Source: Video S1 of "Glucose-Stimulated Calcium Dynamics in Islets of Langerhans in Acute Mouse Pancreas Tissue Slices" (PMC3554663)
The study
The authors cut fresh 140 µm slices of pancreas from 10-20 week old NMRI mice, load them with a calcium dye and use confocal microscopy to follow calcium in many cells across the cut face of an islet of Langerhans while glucose is changed.

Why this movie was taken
It covers the early period after glucose is raised. The slice was kept in 6 mM glucose and then superfused with 12 mM glucose at 37°C. The dye is Oregon Green 488 BAPTA-1, whose fluorescence reports cytoplasmic calcium. Each frame is a single optical section about 4 µm thick, at least 15 µm below the cut surface, shown as F/F0 (fluorescence relative to its initial level) in pseudocolour: blue is low, white is high. One islet, one panel. Frames are 2 s apart, from 90 to 230 s after the start of 12 mM glucose; playback is 2 frames per second. No clock or scale bar is visible in the first and last frames.

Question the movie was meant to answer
Does calcium in the islet cells change during this period after glucose is raised, and if so when, where and with what spatial arrangement?

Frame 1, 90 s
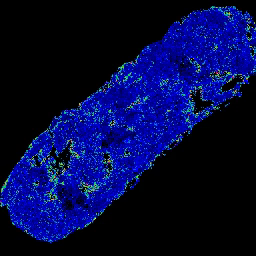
An islet of Langerhans is a compact endocrine organ, in mouse mostly insulin-secreting beta cells, with alpha and delta cells mainly toward the rim and capillaries running throughout. Beta cells sense glucose by metabolising it: rising ATP/ADP closes K-ATP channels, the membrane depolarises, voltage-gated calcium channels open, and the calcium that enters triggers insulin exocytosis. Connexin36 gap junctions couple neighbouring beta cells electrically, so activity in one can recruit others. The step from 6 to 12 mM glucose should carry many cells across their threshold; the experiment asks when each responds, and whether they do so singly, in clusters or as a wave.

At 90 s the islet is still essentially at rest. F/F0 is low and fairly even from one end to the other, and no whole cell or group of cells stands out as active. The delay fits the time needed for glucose to reach the cells and be metabolised. A few patches sit slightly below their surroundings, possibly because glucose-fuelled pumping into the ER lowers calcium before entry begins, though dye or focus differences could do the same. The gaps are probably vessels or poorly loaded cells; the high single pixels around them and along the rim are most likely ratio noise where dye is sparse, rather than calcium signals.

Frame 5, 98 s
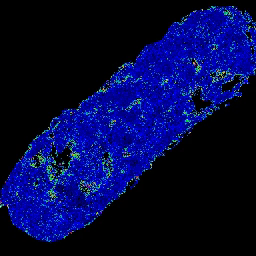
The islet as a whole is still waiting to respond: no cell or cluster rises clearly above the resting level, and no wave starts anywhere. Most beta cells are probably still metabolising the extra glucose, with too many K-ATP channels open for sustained depolarisation and calcium entry.

The one change that builds steadily is in the few cell groups that were below their neighbours at 90 s. Over about 8 s these patches, in the middle of the islet and toward both ends, drift up until they nearly match the surrounding cells. This weakens the idea that fixed dye differences made them low. Their cytoplasmic calcium may be recovering from a brief dip, as ER uptake slows or a little entry begins, but a slight focus drift could also contribute. Because they only return to the common level, this is not yet activation. The specks around the gaps flicker without spreading into neighbouring cells, so they still look like noise.

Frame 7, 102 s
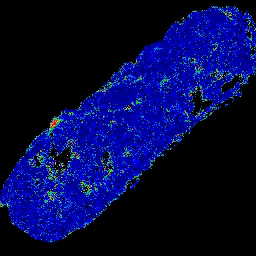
Single cells at the islet rim now show calcium signals, while the interior stays near rest. By 102 s a compact, cell-sized area on the long edge, near the large gap, rises far above its surroundings, having been at baseline 2 s earlier. Its many adjoining bright pixels separate it from the speckle. A weaker patch at the opposite end's rim appears at 100 s and is gone by 102 s, perhaps a brief transient.

Such a fast rise fits a burst of voltage-gated calcium entry, though release from the ER is possible. Neither signal visibly spreads into the islet, so these are not the start of a wave. Their rim position and isolation suggest alpha or delta cells, which can be active independently of beta cells, but early beta cells cannot be excluded.

The three formerly low interior groups keep climbing without a pause and have now caught up with their neighbours. None stands above them yet, so this is still recovery from a dip, or a slow early rise, rather than clear activation.

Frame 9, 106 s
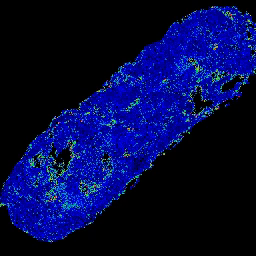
Small groups of cells inside the islet now begin to raise their calcium, in separate places, and they are largely the same groups that sat low at 90 s. In the half containing the large gap, a patch a few cells wide lifts slightly at 104 s and is clearer by 106 s, with one roughly cell-sized area strongest. Fainter patches build over the same seconds in mid-islet and near the gaps toward the opposite end. All three have climbed steadily since 90 s, passing through the resting level without stopping. The tissue between them stays near rest, so this is not one wave travelling along the islet. Probably these are beta cells that sense glucose early: a dip, perhaps from ER uptake, would give way to depolarisation and calcium entry. An F0 set too high in these cells could also produce the low start, but would not by itself explain the continued rise.

The bright rim cell is back near baseline by 104 s and has recruited no visible neighbours. So brief a transient differs from the gradual interior rise, which keeps a non-beta cell plausible.

A separate small group near the long edge away from that cell begins to fall below its neighbours. Calcium uptake could do this, but so could dye loss or tissue leaving the optical section.

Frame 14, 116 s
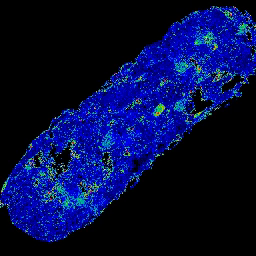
Scattered cells and small groups along the whole islet are now switching on, each on its own schedule, so activation is still asynchronous. A single mid-islet cell flashes at 108 s, is back near baseline at 110 s, then climbs from 112 s to become the strongest responder by 116 s. Its neighbours stay low. Probably it hovers at threshold, with K-ATP closure allowing one brief burst of calcium entry before firmer depolarisation.

Other groups rise more gradually: the patch near the gaps noted earlier, another in mid-islet, and, from 114 s, a new pair toward the far end. In the large-gap half, the strongest signal shifts among cells and sags before recovering. Resting tissue separates these foci, so coupling, if present, is not yet carrying activity across the islet; quiet neighbours may still hold them down electrically.

The far-end rim patch that flickered at 100 s fires again at 110 s and at 116 s, returning to rest between, so it is a repeatedly bursting cell rather than a single accident. Since an interior cell also began with a brief flash, brevity alone is weak evidence that either rim cell is a non-beta cell.

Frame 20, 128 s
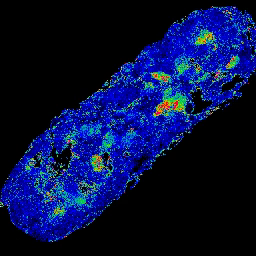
Activation now becomes locally cooperative in one place, though the islet as a whole is still asynchronous. The strong mid-islet cell keeps its calcium high from 116 s. A neighbour toward the nearby gaps flares at 124 s and falls back by 126 s. Then at 128 s that neighbour and the cells between them rise together within one 2 s step. Such rapid joining suggests that gap-junction current carried already near-threshold cells into voltage-gated calcium entry, although independent firing at the same moment is possible.

Elsewhere cells stutter before committing. In the large-gap half, a group beside a smaller gap flares at 118, 124 and 128 s with lulls between, while another flares at 118 s, peaks at 126 s and fades by 128 s. New responders near the far end (from 120 s) and toward one long edge (from 124 s) stay on. The two far-end groups also dip at 126 s and recover at 128 s, in step with the group beside the smaller gap, but just as the other large-gap group peaks. The bursts therefore last about as long as the 2 s sampling step and have no common phase; the partial match may be early coupling or chance. Quiet tissue still separates the foci, so no islet-wide wave has formed.

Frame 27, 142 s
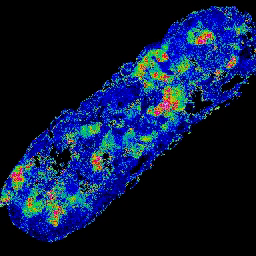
Neighbouring cells now switch on and off as units, and by 138-140 s several of these units share their first beat. Near one long edge, a curved group lights up at 130 s beside the elongated responder. Both fall to near baseline at 132 s and return by 134 s. That shared pause suggests gap-junction coupling, with the cells repolarising together and calcium entry stopping, though a common local drive is possible. It also corrects my note that the long-edge responder stays on.

The strong mid-islet cluster stays high through that pause, and the group beside the smaller gap is rising at 132 s, so the rhythm is not yet shared. At 138 s the mid-islet cluster, the long-edge responder with part of its curved group, and a newly recruited pair toward the opposite long edge are all high; at 140 s they dip together, and most partly recover at 142 s. The cells beside the smaller gap hold their calcium through this dip, and those at the large-gap end barely register it. Probably coupling now lets depolarisation spread among clusters in mid-islet and beyond. Rim cells at the large-gap end switch on at 136 s and persist, and large quiet areas still separate the clusters.

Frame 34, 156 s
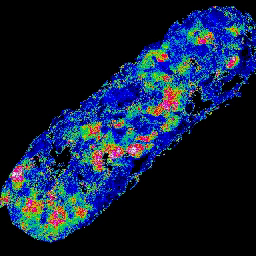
Separate clusters now share beats in quick succession, while recruitment fills in the large-gap end. At 144 s cells on both sides of the smaller gap, the neighbouring pair toward one long edge and the group toward the opposite edge rise together. By 146 s some of these have fallen, yet the long-edge pair stays high. At 148 s the pair, the mid-islet cluster and the long-edge group beyond it all dip; at 150 s they rebound sharply together with the far-end group, dip again at 152 s and recover by 154-156 s. Cells beside the smaller gap on the large-gap side hold their calcium throughout.

Clusters spread over much of the islet thus rise and fall together within single 2 s steps, which suggests gap-junction coupling strong enough to link them on most beats. The region near the smaller gap turned down first, at 146 s, and the rest 2 s later, as a travelling wave would; one such delay does not prove it.

At the large-gap end, calcium spreads gradually through formerly quiet tissue toward the rim from 144 s, and one cell there jumps from rest between 154 and 156 s. Probably slow threshold-reaching is followed by abrupt calcium entry. Quiet regions persist, especially along the long edges.

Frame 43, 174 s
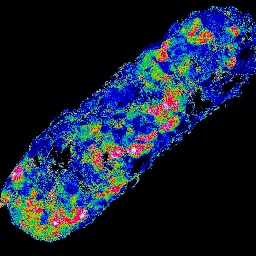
The islet now beats together along most of its length in a regular rhythm, a clear step up from the shifting partnerships earlier. After a dip at 158 s, the large-gap end, the opposite-edge group, the long-edge pair and the mid-islet cluster rise at 160 s, fall at 162 s, rise at 164 s, fall at 166 s and rise at 168 s; after a lull at 170-172 s they are high again at 174 s. That is about one beat every 4 to 4.5 s. With 2 s sampling the true interval could be somewhat shorter, and the lull may be a beat caught between frames. Quiet cells stay flat, arguing against a brightness or focus artefact. Probably coupling carries depolarisation between clusters on each beat, with calcium entry following and pumps partly clearing it before the next. The far-end group peaks at 170 s, as the large-gap end falls, which fits a wave reaching it last; another recording from this study, sampled faster, shows waves crossing the tissue every 4 s or so.

These shared beats also recruit a formerly silent strip of cells on the long edge between the smaller gap and the large-gap end, first faintly at 164 s and more strongly at 168 and 174 s. The cell that jumped at 156 s falls back at 158 s and fires again with every beat. Cells beside the smaller gap stay high throughout, so they either clear calcium slowly or keep firing between beats.

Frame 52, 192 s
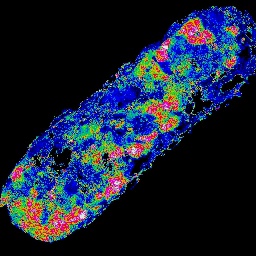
The islet keeps its shared rhythm on top of a raised calcium level, so many active cells no longer return to rest between beats. The large-gap end, the long-edge strip, the opposite-edge group and parts of mid-islet dip at 176, 180, 184 and 190 s and are high at 178, 182, 188 and 192 s, still one beat every 4 s or so. Probably coupled beta cells repolarise only briefly, and calcium entry resumes before pumps clear the cytoplasm; the opposite-edge group, which falls deepest, may clear fastest or receive the weakest drive. At 186 s this group and cells toward the far end turn up 2 s before the large-gap end and strip, so the beat is not strictly simultaneous across the islet. Beats faster than the 2 s sampling could be missed.

Recruitment strengthens within existing territories: the long-edge strip and large-gap end are fuller at 192 s. The far-end group also climbs and is at its highest at 180 s, while the others dip, suggesting that the beat reaches it late or couples to it weakly. Growth is not universal, since cells flanking the smaller gap and part of the mid-islet cluster end lower than at 174 s. Quiet patches persist despite active neighbours; they may be non-beta, poorly coupled or high-threshold cells.

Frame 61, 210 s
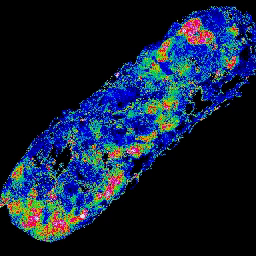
The islet moves from broad calcium swings into a lower, sustained state, and the shared beat shrinks back to the large-gap end. After 192 s calcium falls in the opposite-edge group, the cells flanking the smaller gap on the large-gap side and the mid-islet cluster, and it drifts lower by 210 s with only faint ripples. At the large-gap end the beat goes on, high at 196, 200, 204 and 208 s and lower between, with one cell there swinging strongly each time. So much of the tissue that beat together now holds a steadier level, while this one coupled region still depolarises and repolarises every 4 s.

The far-end group stays high throughout, so uniform bleaching or focus drift cannot explain the whole pattern, though either may add to the decline. The long-edge strip loses its beat after 192 s and sags slowly from about 202 s while remaining well above rest. Probably calcium entry is being curbed by channel inactivation and potassium currents while pumps and ER uptake catch up, leaving K-ATP closure to maintain partial depolarisation. In other islet slices an initial transient rise gives way to a plateau carrying regular oscillations (PMC3855743). Smaller swings outside the large-gap end may mean weaker bursts or bursts that 2 s sampling blurs. Quiet patches are still not recruited.

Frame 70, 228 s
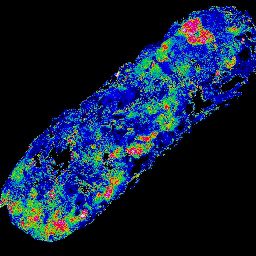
The islet's active cells settle further: calcium declines slowly in most clusters, with almost no new recruitment, and the last regular beat loses its grip. The large-gap end is high at 212 s and lower at 214 s, then its swings become small and irregular, with one clear rebound at 224 s. A small part of the curved long-edge group flares at 218 s and again at 224 s while its neighbours hardly change. The second flare coincides with the large-gap rebound, perhaps through a remnant of coupling, perhaps by chance. The rim cells at the large-gap end, the mid-islet cluster and the elongated long-edge responder also weaken, and the long-edge strip continues its slow decline, narrowing and dimming by 226-228 s. Even so, most of these cells remain above rest.

Probably extrusion and ER uptake now slightly exceed a reduced calcium entry, while K-ATP closure keeps the cells partly depolarised. Bleaching or focus drift may contribute, but the far-end group stays high and the long-edge pair holds its level while cells flanking the smaller gap fall, so local differences in entry or clearance seem likely. Because this dye has high affinity, near-saturation could hide a modest fall in the strongest cells.

Quiet patches border active groups as before, so activation remains regional.

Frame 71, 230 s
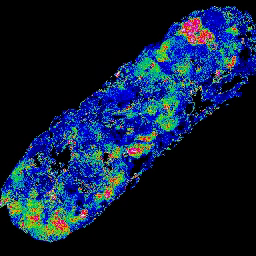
The islet's calcium pattern does not visibly change over these last 2 s. The far-end group, the long-edge pair, the long-edge strip and the stronger cells at the large-gap end all stay above rest, and their small differences are no larger than the flicker between frames. In these cells calcium entry and removal are therefore nearly balanced on this timescale, probably with K-ATP channels mostly closed and the membrane partly depolarised. One 2 s step cannot show whether a weak beat continues.

The movie ends with activation still regional. Calcium rose first in scattered cells, then in local clusters, then in beats shared along most of the islet every 4 s or so, before the beats shrank toward the large-gap end and the rest settled to a lower, uneven plateau. Quiet areas beside active groups remain unrecruited after 230 s in 12 mM glucose. Coupling may be too weak to bring them in, or their threshold may be higher; some may not be beta cells. Calcium imaging alone cannot separate these possibilities.

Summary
Beta cells turn glucose into electrical activity: metabolism raises ATP, K-ATP channels close, the membrane depolarises and calcium enters through voltage-gated channels to trigger insulin release. Gap junctions can link neighbouring cells. Only calcium is measured here; the electrical steps are inferred.

At 90 s in 12 mM glucose the islet is near rest, with three interior patches slightly low. These climb steadily and by 106 s are among the first to rise above their neighbours. A rim cell flashes at 102 s. Single cells and groups then switch on asynchronously, many stuttering before staying active. From 128 s neighbours rise together, and at 138-140 s clusters in mid-islet and beyond share a first beat. From about 150 s, and regularly from 156 to 192 s, most of the active tissue rises and falls together about every 4 s, probably through coupling, while calcium stays raised between beats and recruitment fills the large-gap end and a long-edge strip. After 192 s the beats shrink to the large-gap end, where they continue until about 214 s with a last rebound at 224 s. Most clusters decline to a lower, uneven plateau that lasts to 230 s, with some regions never recruited.

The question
Yes, calcium changes strongly in this period. The islet is near rest at 90 s, the first interior rises come at 104-106 s, activity is widespread but patchy by 142 s and at its fullest around 192 s, and a lower plateau remains at 230 s. About 40% of the section becomes clearly active, half of it by about 148 s; in other NMRI slices the median delay at 12 mM was 145 s (PMC8988149). Spatially, activation begins in scattered foci, grows into local clusters and becomes largely synchronous across the active tissue, with the far end sometimes about 2 s late, while quiet areas persist.

The movie answers whether, when and where clearly for this optical section, and shows a shared rhythm. It cannot settle how the beat travels: 2 s sampling is close to the limit for a 4 s beat, so the true interval may be somewhat shorter and wave direction is uncertain. Cell types are unlabelled, and this is one islet.

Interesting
1. Some patches stay quiet beside strongly active cells, at the far end and along the long edges (142-230 s). They may be non-beta, poorly coupled or high-threshold cells. The persistence is clear; the cause is unknown. Raise glucose further, add a K-ATP blocker, then stain the same slice for hormones and connexin36.

2. After 192 s the islet-wide beat fades while the large-gap end keeps beating every 4 s and the far-end group stays high. Weaker coupling, different burst lengths, slower clearance or dye saturation could explain this. I am sure of the difference, not its cause. Fast line scans with a lower-affinity dye, and a gap-junction blocker, would test them.

3. The three patches that sit low at 90 s reach the common level by 102 s and go on rising, with much of the strongest early interior rise lying within them. An initial ER uptake dip might mark early glucose-responsive cells. The link in place is clear; the dip is uncertain, since an F0 set too high could also make them look low. Record from before the glucose step, with and without a SERCA inhibitor, and map dips against response times.

